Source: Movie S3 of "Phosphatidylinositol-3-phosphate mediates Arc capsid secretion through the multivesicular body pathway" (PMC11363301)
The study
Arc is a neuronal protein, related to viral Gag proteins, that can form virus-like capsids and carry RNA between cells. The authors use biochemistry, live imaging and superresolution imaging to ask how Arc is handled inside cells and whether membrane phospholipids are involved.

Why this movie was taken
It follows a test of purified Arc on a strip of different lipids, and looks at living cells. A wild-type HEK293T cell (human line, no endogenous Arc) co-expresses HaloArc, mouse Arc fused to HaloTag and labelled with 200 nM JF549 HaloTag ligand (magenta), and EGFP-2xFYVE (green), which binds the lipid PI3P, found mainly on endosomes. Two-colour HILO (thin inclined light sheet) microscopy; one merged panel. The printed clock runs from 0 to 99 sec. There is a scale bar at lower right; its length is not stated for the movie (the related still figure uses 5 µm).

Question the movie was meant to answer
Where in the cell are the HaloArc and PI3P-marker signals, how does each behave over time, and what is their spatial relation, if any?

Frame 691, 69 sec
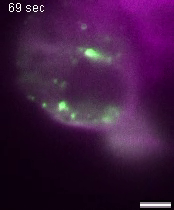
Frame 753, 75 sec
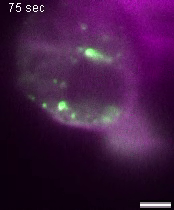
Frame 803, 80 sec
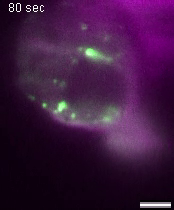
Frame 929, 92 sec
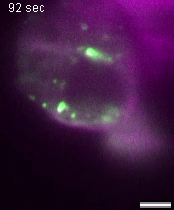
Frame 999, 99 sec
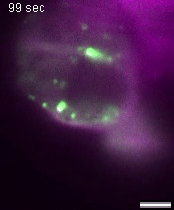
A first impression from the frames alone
A PI3P- and HaloArc-positive punctum moves inward while the large body stretches out to meet it. Seen: a small pale punctum appears beside the cell edge at about 76-77 sec, closes on the body by 79-80 sec and is no longer separate by 82 sec. The body loses its opposite shoulder and extends an edge-facing lobe toward it. Most other endosomes stay still, so whole-cell drift does not explain this. The two-sided approach is unusual for a simple cargo run. Inference: a tether, short tubule or shared track pulls the two membranes together, and HaloArc rides on the small one. A retracting tubule tip or a turning cluster is also possible. It is one event, so shared motion of Arc and PI3P rests on n=1.

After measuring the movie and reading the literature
A small endosome joins a larger one
In one cell, a small spot marked for the lipid PI3P appears near the cell edge, travels about one micrometre in 3-4 seconds and becomes inseparable from a larger marked body, but the movie cannot show that it carried Arc protein or that the two were pulled together.

What could not be tested comes first: there is no FYVE-only leakage control, no volume series, no fusion assay and no microtubule drug, so cargo, fusion and force remain open. The event is one in one cell.

Small endosomes move inward and dock with or fuse to larger ones. The event at 76-82 s looks like one such encounter. A faint PI3P-marked punctum emerges beside the cell edge at frame 769 and moves almost in a line from x=50.6 to 57.0 px by frame 805, about 1 µm in 3.6 s if the bar is 5 µm. It brightens about fourfold. It is resolved from the body until frame 805 and not from 809; the new lobe lasts to the end. Drift is negligible, and a docking detector finds this event and no other in the movie.

The body does lose its far shoulder and gain an edge-facing lobe. But the lobe was brightening before the punctum was visible, and its front was only 0.8 px beyond its earlier wander by frame 765. The later advance coincides with overlap of two blurred images and then relaxes by 1.7 px. The sharp shoulder loss at 765-777 does coincide with the punctum's appearance, so coupling is not excluded. A rearranging cluster that receives a transported vesicle is simpler.

A red peak travels with the green. Its locally corrected red-to-green flux, 0.35±0.08, matches 7 of 9 static puncta (0.30-0.42), where red follows green through changes in brightness. That fits GFP leakage under simultaneous excitation, or Arc in fixed proportion. Against leakage, a bright Rab7 visitor in S7 shows almost no red, though display scaling may hide it. Arc on the punctum is possible, not shown.

The full two-sided event was seen in 0 of 4 other two-colour movies, with only the top three candidates inspected in each. Its parts recur: in S7 a Rab7 carrier joins a body, looks merged for 6-7 s and leaves; in S4 a body extends a lobe without any merger. These show that apparent merger need not be fusion, and that reaching need not mean pulling.

Fig. 3C-D and Fig. S8E show static overlap only. Endosome collision, kiss-and-run and fusion are described and counted in PMC10397212, and in PMC7194439 and PMC9359993. Gag co-transport with vesicles is known (PMC10891346).

Verdict: a genuine single encounter, a new case of a known kind. Raw channels with a FYVE-only control would decide the Arc question; volume imaging would decide docking versus rotation.

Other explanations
1. Tether, tubule or shared track pulling both sides: about 0.1. For: two-sided geometry, shoulder timing. Against: lobe first, no link resolved (a dip until frame 793), one event, S4 lobe without merger.
2. Retracting tubule tip of the body: about 0.07. For: pale, brightening, returning inward. Against: no earlier outward extension in the kymograph.
3. Cluster rotating or shifting through the thin light sheet, as the whole explanation: about 0.1; as a contributor to the body's reshaping, likely. For: lobe gains (+1158) while shoulder loses (-429) and clipped total is flat. Against: does not itself give a separate 6 px approach.
4. HaloArc truly rides on the punctum (not exclusive with 1-3): about 0.3. For: the red peak; independent Arc clusters elsewhere; in S7 the bright green visitor has almost no red and some bright Rab7 spots have R/G near 0, so leakage is not large in every movie; one S3 punctum departs from the common ratio. Against: R/G equals that of static FYVE puncta, and red followed green when three puncta changed by about 30-80 percent. Display black level in S7 may hide leakage.
5. Drift, splice or compression as cause of the motion: under 0.02.

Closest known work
Nearest: PMC10397212 (opened, passages): lattice light-sheet movies of APPL1 and EEA1 endosomes with kiss-and-run, collisions leading to fusion, and conversions, counted over whole cells (136 events, 18 in nocodazole). Same: one endosome runs into another and joins. Differs: markers, volumetric, no Arc.
PMC7194439 (opened, passages): EEA1-GFP vesicles mostly oscillate, with infrequent fusion and fission. Same: rare merger in a static population. Differs: marker, HeLa.
PMC9359993 (opened, passages): Rab5 vesicles fuse, or dock on SNX1 endosomes for seconds and leave or fuse. Same: small-to-large docking; resembles S7 too. Differs: markers.
PMC10891346 (opened, passages): HIV-1 Gag moves with Syntaxin 6 vesicles. Differs: protein and marker.
PMC11363301 (source, opened): static Arc/PI3P overlap; Arc co-moving with Rab5, CD63, Rab7.
Left as new: only one instance in a HaloArc/FYVE cell, and an uncertain pre-contact lobe.

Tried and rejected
Peak R/G as evidence for Arc: inflated by low colour resolution; integrated flux used. Pooled difference ratio 0.49 as Arc enrichment: falls to 0.35±0.08 with local background, and null red mean is positive (18-23). Body flux gain as proof of fusion: core clipped. First tracker: missed the known event, replaced by a detector that finds it. Its top hits in S5 and S9 were mostly diffuse texture or shape flicker, not dockings. Raw-difference ratios at static spots (0.28 and 0.07) disagree with a fixed ratio but include diffuse red background change; locally corrected ratios were preferred. S4 candidate at 741-805 checked and found to be a lobe without merger.

